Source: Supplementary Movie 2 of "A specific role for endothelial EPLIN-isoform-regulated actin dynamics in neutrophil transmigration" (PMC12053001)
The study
The authors use cultured human umbilical vein endothelial cells (HUVEC), activated with the inflammatory cytokine TNF-α (50 ng/ml, 6 h), to ask how different kinds of endothelial actin filaments behave when neutrophils cross the cell layer.

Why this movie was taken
To follow the Arp2/3 complex, which builds branched actin networks, in the living endothelium while leukocytes are present. The confluent HUVEC moderately express EGFP-p20, a fluorescent subunit of the Arp2/3 complex (green), introduced by lentivirus. Freshly isolated human neutrophils were added; they do not carry the green marker and are followed by phase contrast. Spinning-disk live imaging, 40x oil objective, 37 °C. After a title card, three panels show the same field: EGFP-p20 (left), phase contrast (middle, grey) and merged (right). The printed clock is mm:ss and reads 16:20 in the last usable frame. White arrows were added by the authors. The frame interval is not stated, and no scale bar is visible in the frames supplied.

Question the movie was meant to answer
Does the distribution of the Arp2/3 complex in the endothelial cells change around a neutrophil crossing the layer, and if so, where and when?

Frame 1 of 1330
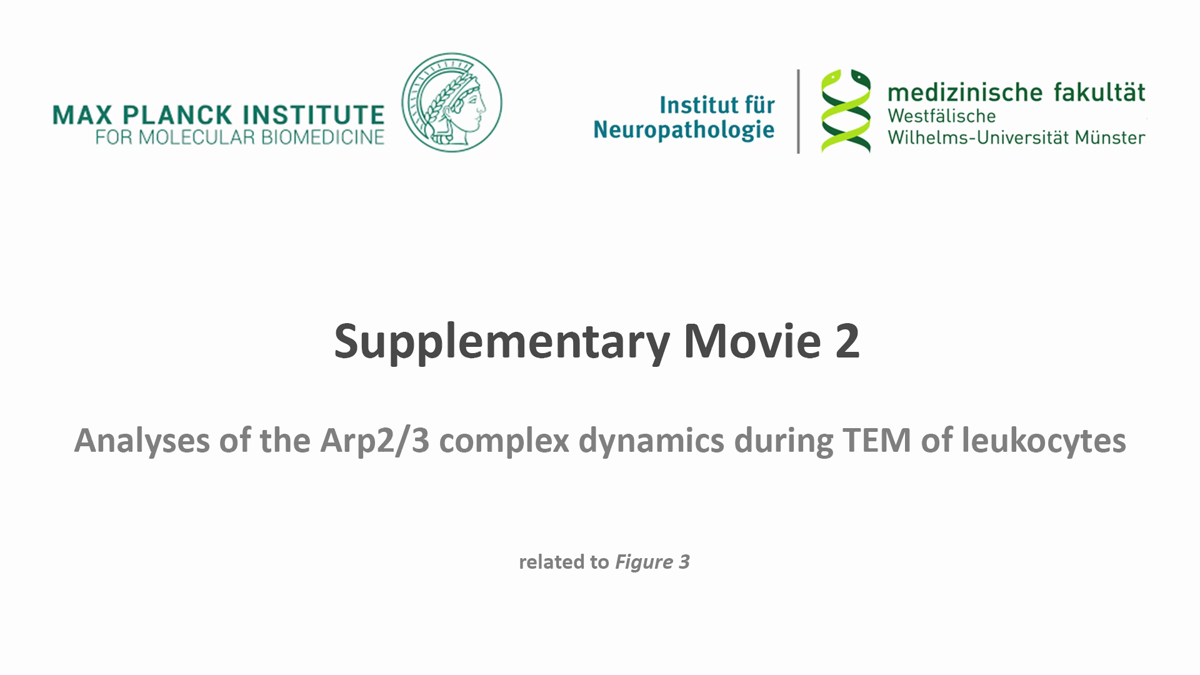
The system is a confluent sheet of human umbilical vein endothelial cells, the lining neutrophils must breach to leave the blood. Six hours of TNF-α should have made these cells display E-selectin, ICAM-1 and VCAM-1 and secrete chemokines, so added neutrophils can adhere, crawl and, usually at cell-cell junctions, squeeze through. VE-cadherin holds those junctions together, anchored to actin that is partly contractile bundles and partly branched network. The Arp2/3 complex nucleates the branches: when activated by WAVE or N-WASP it binds an existing filament and starts a daughter filament, driving lamellipodia. In other endothelial work, small junction-associated lamellipodia of this kind renew VE-cadherin contacts, and Arp2/3-dependent ruffles help close gaps after leukocytes pass.

EGFP-p20 reports where the complex gathers, not how much actin it polymerises, and because only the endothelium carries it, local enrichment cannot come from the neutrophil. The complex might collect early, around the adherent neutrophil, during passage as a rim around the pore, or only afterwards as the pore seals; it might also stay unchanged or be lost there.

No cells are visible yet: the frame is a title card announcing Arp2/3 dynamics during transendothelial migration (TEM), so the starting state of junctions and neutrophils is still unknown.

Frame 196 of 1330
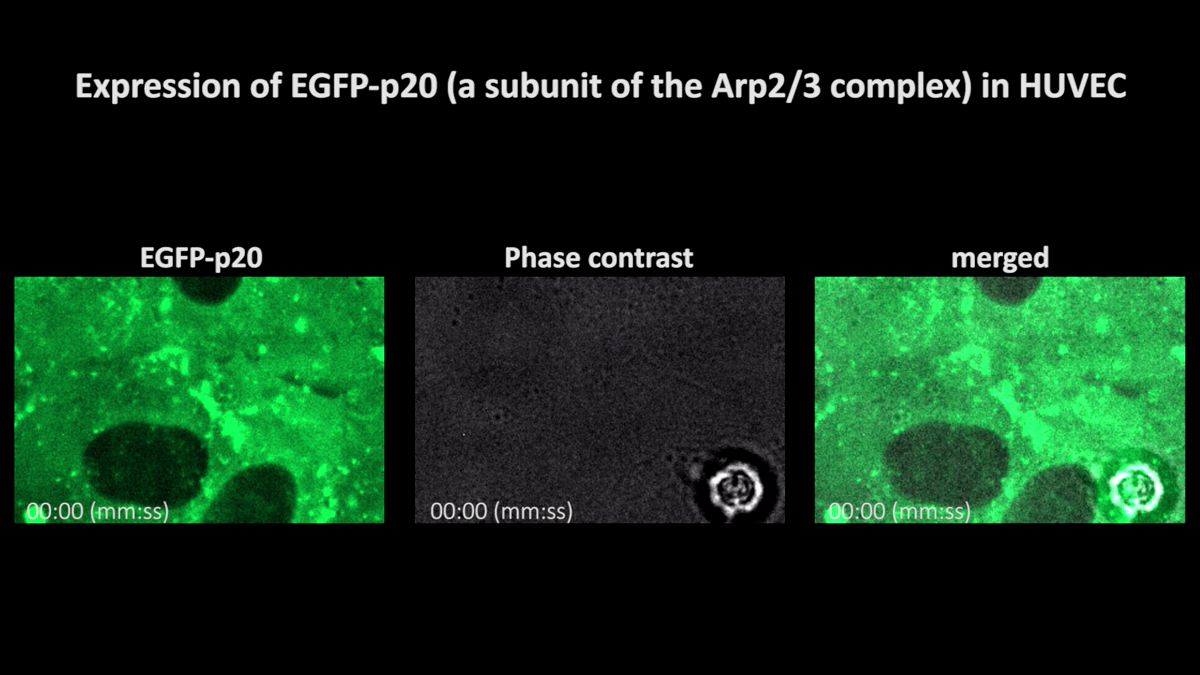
At time zero the endothelium already has an active Arp2/3 landscape before any crossing is seen. EGFP-p20 fills the cytoplasm and is low in three nuclei, as expected for a complex that is mostly a soluble, inactive pool. Over this lies a string of irregular bright patches, running between the nuclei, and many scattered puncta. The patches probably mark a cell border where branched actin is pushing small junction-associated lamellipodia over the neighbour, though without a VE-cadherin marker, ruffles or thicker, overlapping cytoplasm could look similar. The puncta may be endocytic or vesicle-associated actin.

One neutrophil sits beside a nucleus, away from the brightest patches. It is round and strongly phase-bright, so it is most likely still on the apical surface and not yet spread or crawling. EGFP-p20 shows no clear ring or cup around it, so contact alone has not visibly gathered Arp2/3 here. This gives the baseline: later enrichment must exceed these spontaneous patches.

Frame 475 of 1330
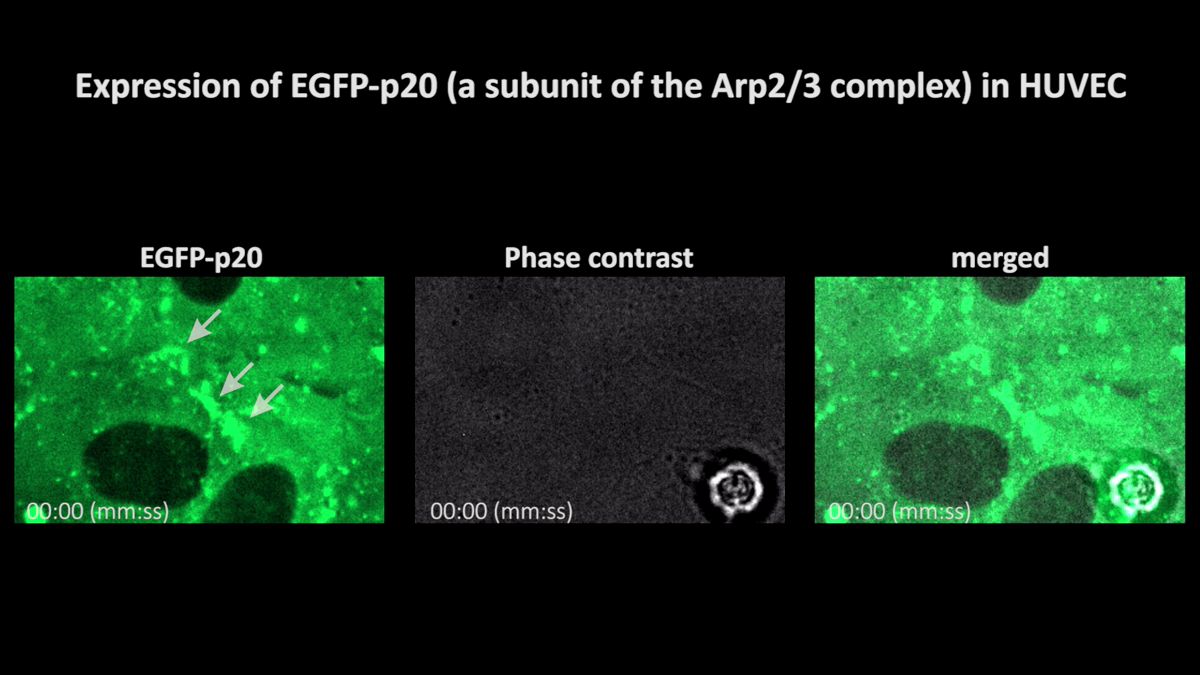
The endothelium and neutrophil have not moved on: the clock still reads 00:00 and the same image is held, so the unchanged EGFP-p20 pattern says nothing about how stable these structures are. In other endothelial work, junction-associated lamellipodia grow and collapse within minutes, so whether these patches turn over must wait until time runs.

The authors single out three Arp2/3-rich patches along the line between the nuclei. Their choice fits the idea that these are lamellipodia at a cell border, but doesn't prove it. The complex is unevenly spread along this line, with a loose, ragged cluster at one end, two denser plaques nearer the nuclei and weaker stretches between. Such spacing would be expected if branched actin forms intermittently where VE-cadherin contacts are locally sparse, which can't be checked here. The neutrophil lies away from all three, so it is unlikely to have induced them by direct contact.

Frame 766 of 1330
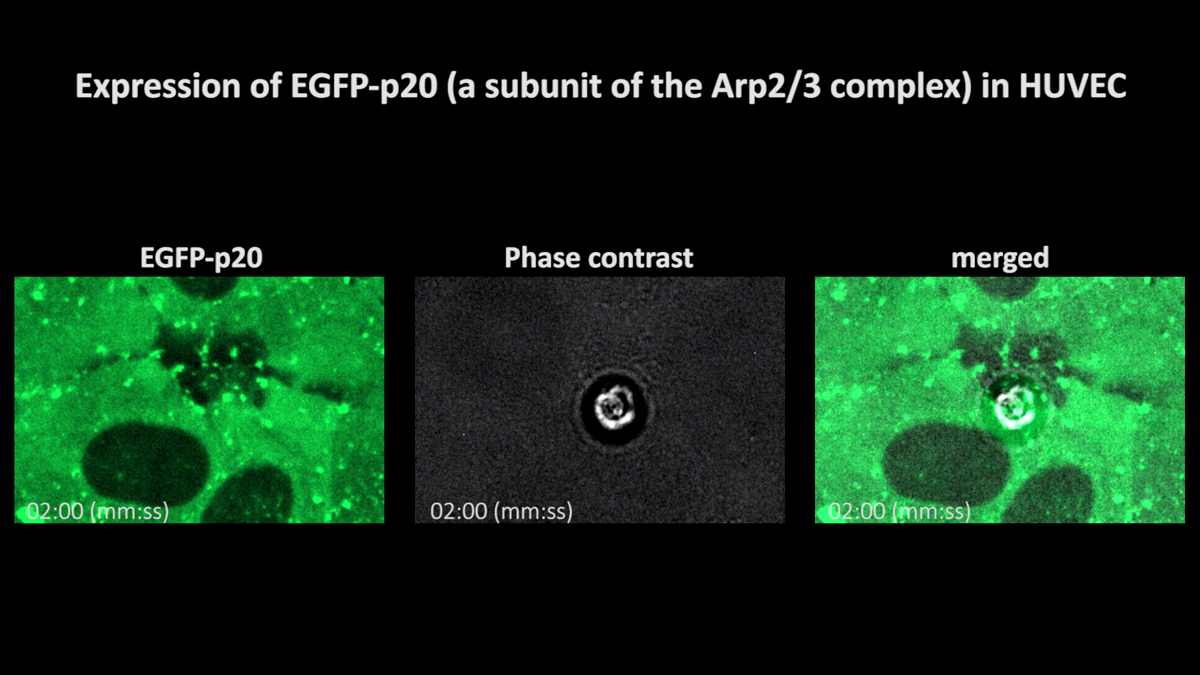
The neutrophil crawls to the endothelial border, and the sheet opens where Arp2/3-rich patches have just wound down. From 00:40 to 01:20 it advances with a ruffled front past the lower nuclei. Meanwhile the patches remodel: two become ring-like at 00:40, the one nearer the neutrophil's path is largely spent by 01:00, and the other condenses into a compact plaque that shrinks as the neutrophil covers it. The first loss precedes any gap, which suits ordinary lamellipodial turnover, though arrival of the neutrophil could have ended the last patch.

The clock shows 01:40 on two successive images. In the first the neutrophil is spread over an unbroken sheet; in the second it has rounded up beside a ragged EGFP-p20-poor gap, which more than doubles by 02:00. Dark slits on both sides line up with the gap, so the border probably runs along them.

Small EGFP-p20 foci now line the gap's margin on the neutrophil's side, as the authors' arrowheads show, with about five times more bright area there than in the image before. They probably report local Arp2/3 recruitment at the opening edge, though compacted cytoplasm could look similar, and they form no continuous ring. A flattened leading part may already be pushing beneath the cells, so the gap alone doesn't prove Arp2/3 dissociation.

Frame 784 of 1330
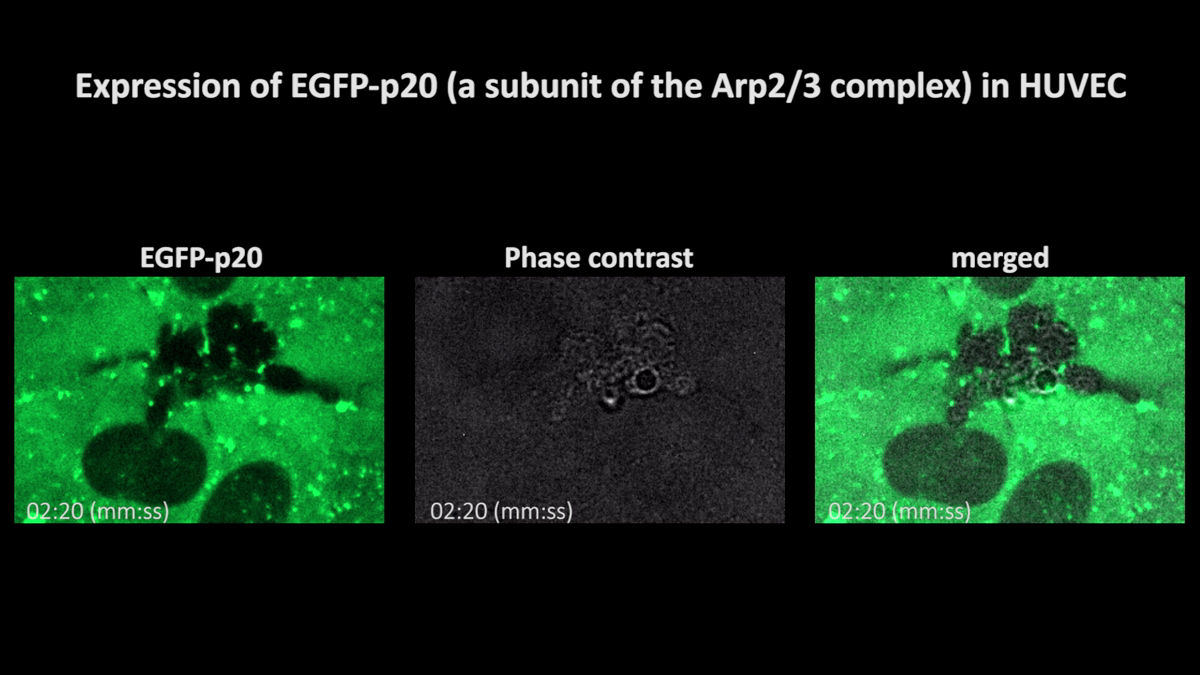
The neutrophil has largely crossed the endothelium, its rounded body squeezing through within the 20 s between 02:00 and 02:20. The tall phase-bright body has given way to a flat, lobed, low-contrast cell whose outline matches the EGFP-p20-poor area, as expected of a neutrophil spreading beneath the sheet. Two compact phase structures remain at the border: a dark-centred ring within the footprint, and a small bright body close to where the rounded cell sat. Either could be a part of the neutrophil still at or just above the pore.

This changes my reading of the gap: much of it is probably the neutrophil's footprint, where its body displaces endothelial cytoplasm from the imaged plane, rather than an equally wide hole. EGFP-p20 loss there is therefore weak evidence for Arp2/3 dissociation.

The EGFP-p20 foci along the lower cell's margin persist beside both structures, and a thin strand, perhaps stretched cytoplasm, runs between two lobes. The passage is thus accompanied by small, separate accumulations, but by no continuous Arp2/3 rim, though a brief one could fall between images. Sealing cannot yet be judged.

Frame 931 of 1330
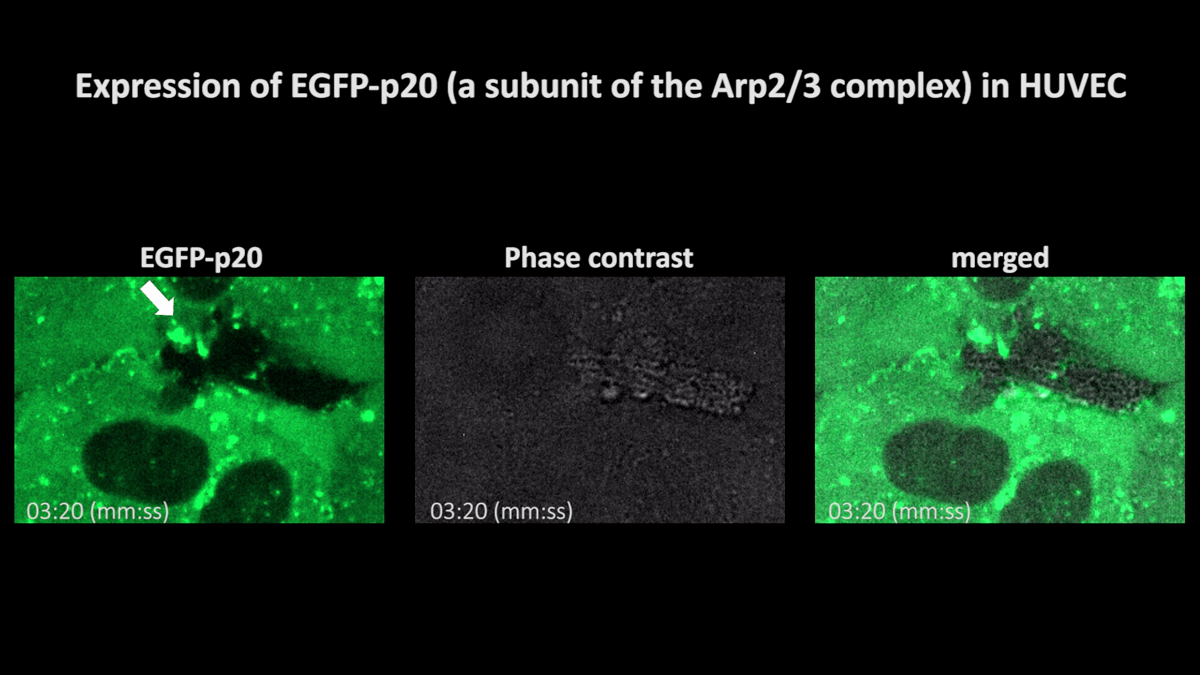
The endothelium begins to rebuild behind the neutrophil, and Arp2/3 gathers first in the lower cell, then at the upper cell's returning edge. From 02:40 an EGFP-p20 band brightens in the lower cell, between the crossing site and the strip between the nuclei, on ground the neutrophil's body has left. It roughly triples in bright area between 02:20 and 03:00. By 03:20, on the side the neutrophil is vacating, cytoplasm has advanced into the upper lobes with a dense patch (arrowed by the authors) and a bright strand at its front. The slit leading away there has narrowed to a beaded EGFP-p20 line, as if the neighbours are meeting again. Branched actin probably drives lamellipodia here, though folded or thick cytoplasm could add brightness.

The phase ring shifts along the border with the neutrophil by 03:00 and is gone by 03:20, so it was probably part of the moving cell rather than a tail held in a fixed pore. The small bright body stays behind, a better candidate for a tethered rear. The neutrophil is now flat and elongated along the former border, most likely beneath the sheet.

The far slit has become its dark footprint without a comparable plaque. The larger accumulations are therefore local and follow passage, but closure is incomplete.

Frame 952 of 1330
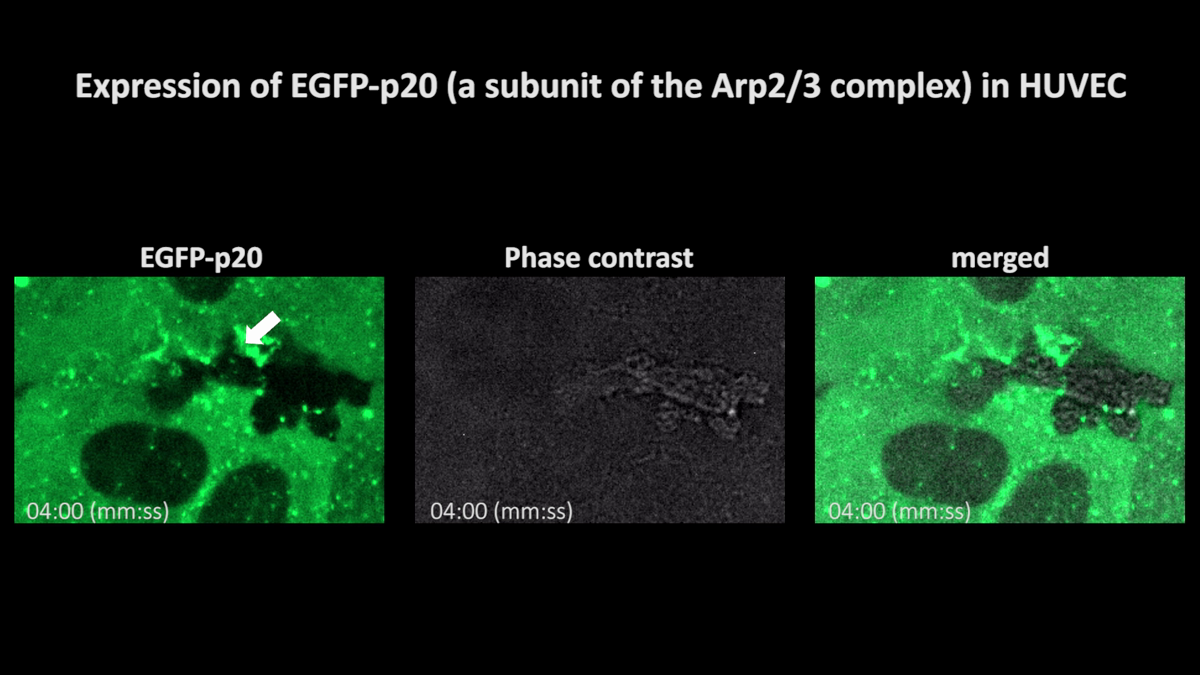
The endothelium rebuilds its margin in successive bursts of Arp2/3 recruitment. By 03:40 the first EGFP-p20 patch has grown into a dense plaque pushing into the gap, and a second has appeared farther along the same cell's edge, toward the neutrophil's main body. By 04:00 the first has thinned to strands with cytoplasm behind them, while the second is a compact, ragged patch, now arrowed. The beaded line along the vacated slit also broadens, then breaks up.

Growth and loss within about 20–40 s suit lamellipodia that push out branched actin, then disassemble it once an area is covered. Stationary folds fit less well, though transient ruffling could look similar.

The neutrophil meanwhile puts new lobes toward the lower neighbour, probably beneath it. EGFP-p20 is displaced there, with only puncta at the lobes, so neutrophil contact alone still doesn't gather Arp2/3. Phase texture persists in the narrow dark strip below the patches, so some of the unfilled space is still neutrophil and closure remains partial.

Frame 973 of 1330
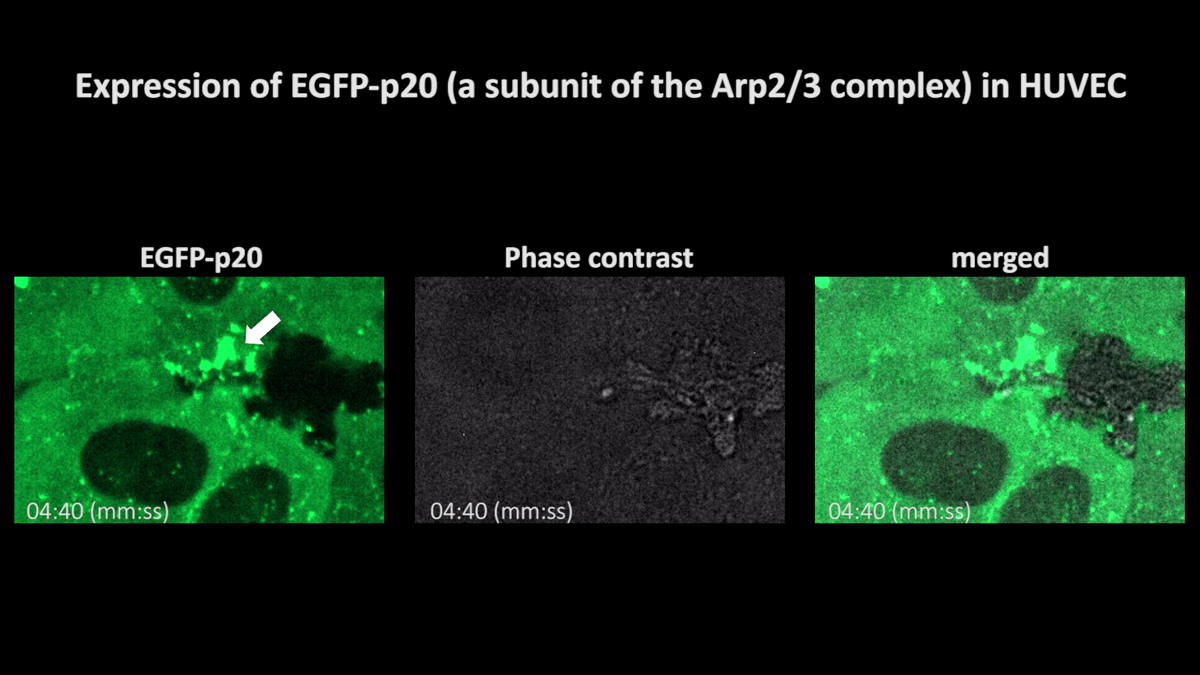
The endothelium is closing up directly behind the neutrophil, and Arp2/3 recruitment follows the neutrophil's retreating rear. By 04:20 the arrowed EGFP-p20 patch has swelled into a broad, dense plaque against the footprint's trailing edge, while the older strands fade. By 04:40 it has split into compact clumps, with new ones along the strip, and the dark space there has shrunk to a thin slit. This sequence suits successive lamellipodia: each pushes over vacated ground, then its branched network is dismantled or remodelled as the next forms.

The lower neighbour also contributes, with a weaker, ragged EGFP-p20 fringe at 04:20 that leaves a few puncta. Both cells therefore probably advance, though unequally.

The neutrophil moves along the border toward the field's edge, trailing thin phase-visible processes. The small bright body at the crossing site dims at 04:00–04:20 and is bright again at 04:40 in the same place, so it has not been pulled along; it may be a tethered rear or a fragment left behind. The neutrophil's advancing side gains no comparable Arp2/3, so release of space, perhaps through lost membrane tension or junctional contact, is a likelier trigger than contact with the neutrophil. Whether VE-cadherin reconnects can't be seen here.

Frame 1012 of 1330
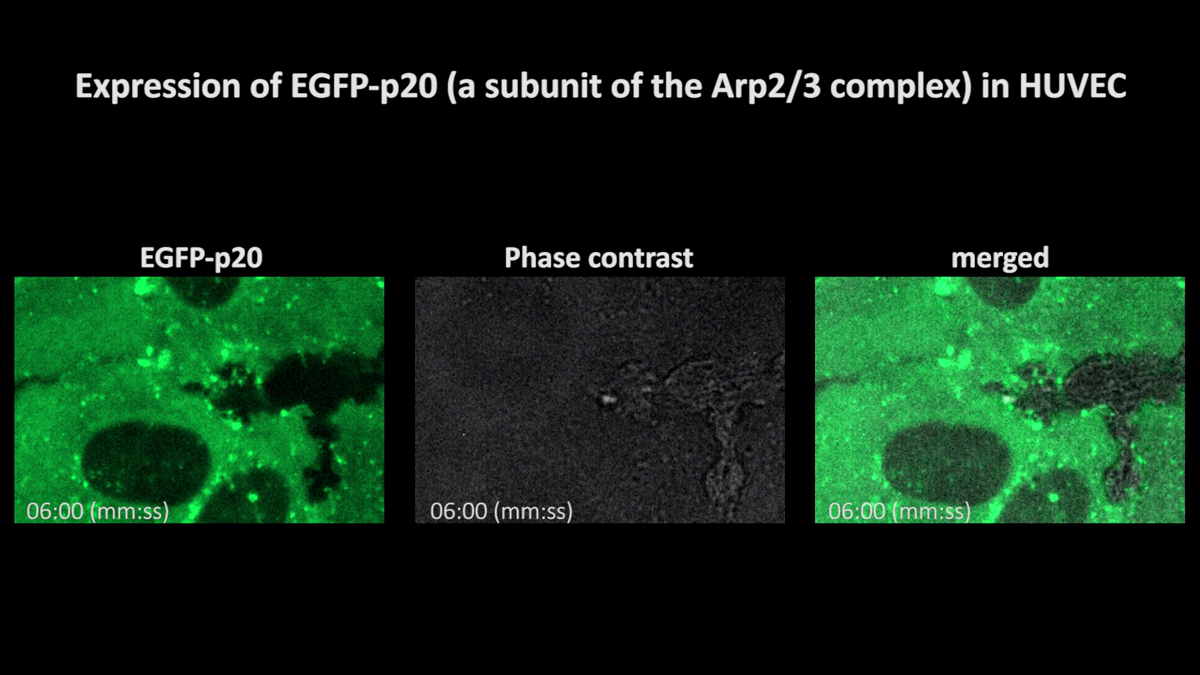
The endothelium loses part of the ground it had just regained, so closure behind the neutrophil is reversible. At 05:00 the EGFP-p20 clumps join into an arc over the former slit, and the main plaque stays dense through 05:20, although an EGFP-p20-poor lobe is already growing beside it. By 05:40 the plaque has collapsed to small spots and the lobe has become a pocket edged by fresh clumps; by 06:00 these have mostly dispersed into puncta.

Phase contrast shows neutrophil texture in this pocket, reaching back toward the small bright body, so the neutrophil's rear has probably re-spread and pushed cytoplasm aside, rather than left an empty hole. That body has hardly moved since 02:20, which suits a tethered rear more than a retracting tail; in mice, the rear of an extravasating neutrophil can likewise stay held while the front moves on (PMC10431918). The edge clumps may be renewed recruitment or plaque remnants.

Meanwhile the main footprint narrows as the upper endothelial cell refills its side without a comparable plaque, so large Arp2/3 bursts don't accompany every advance. The neutrophil also extends its lobe toward the lower neighbour.

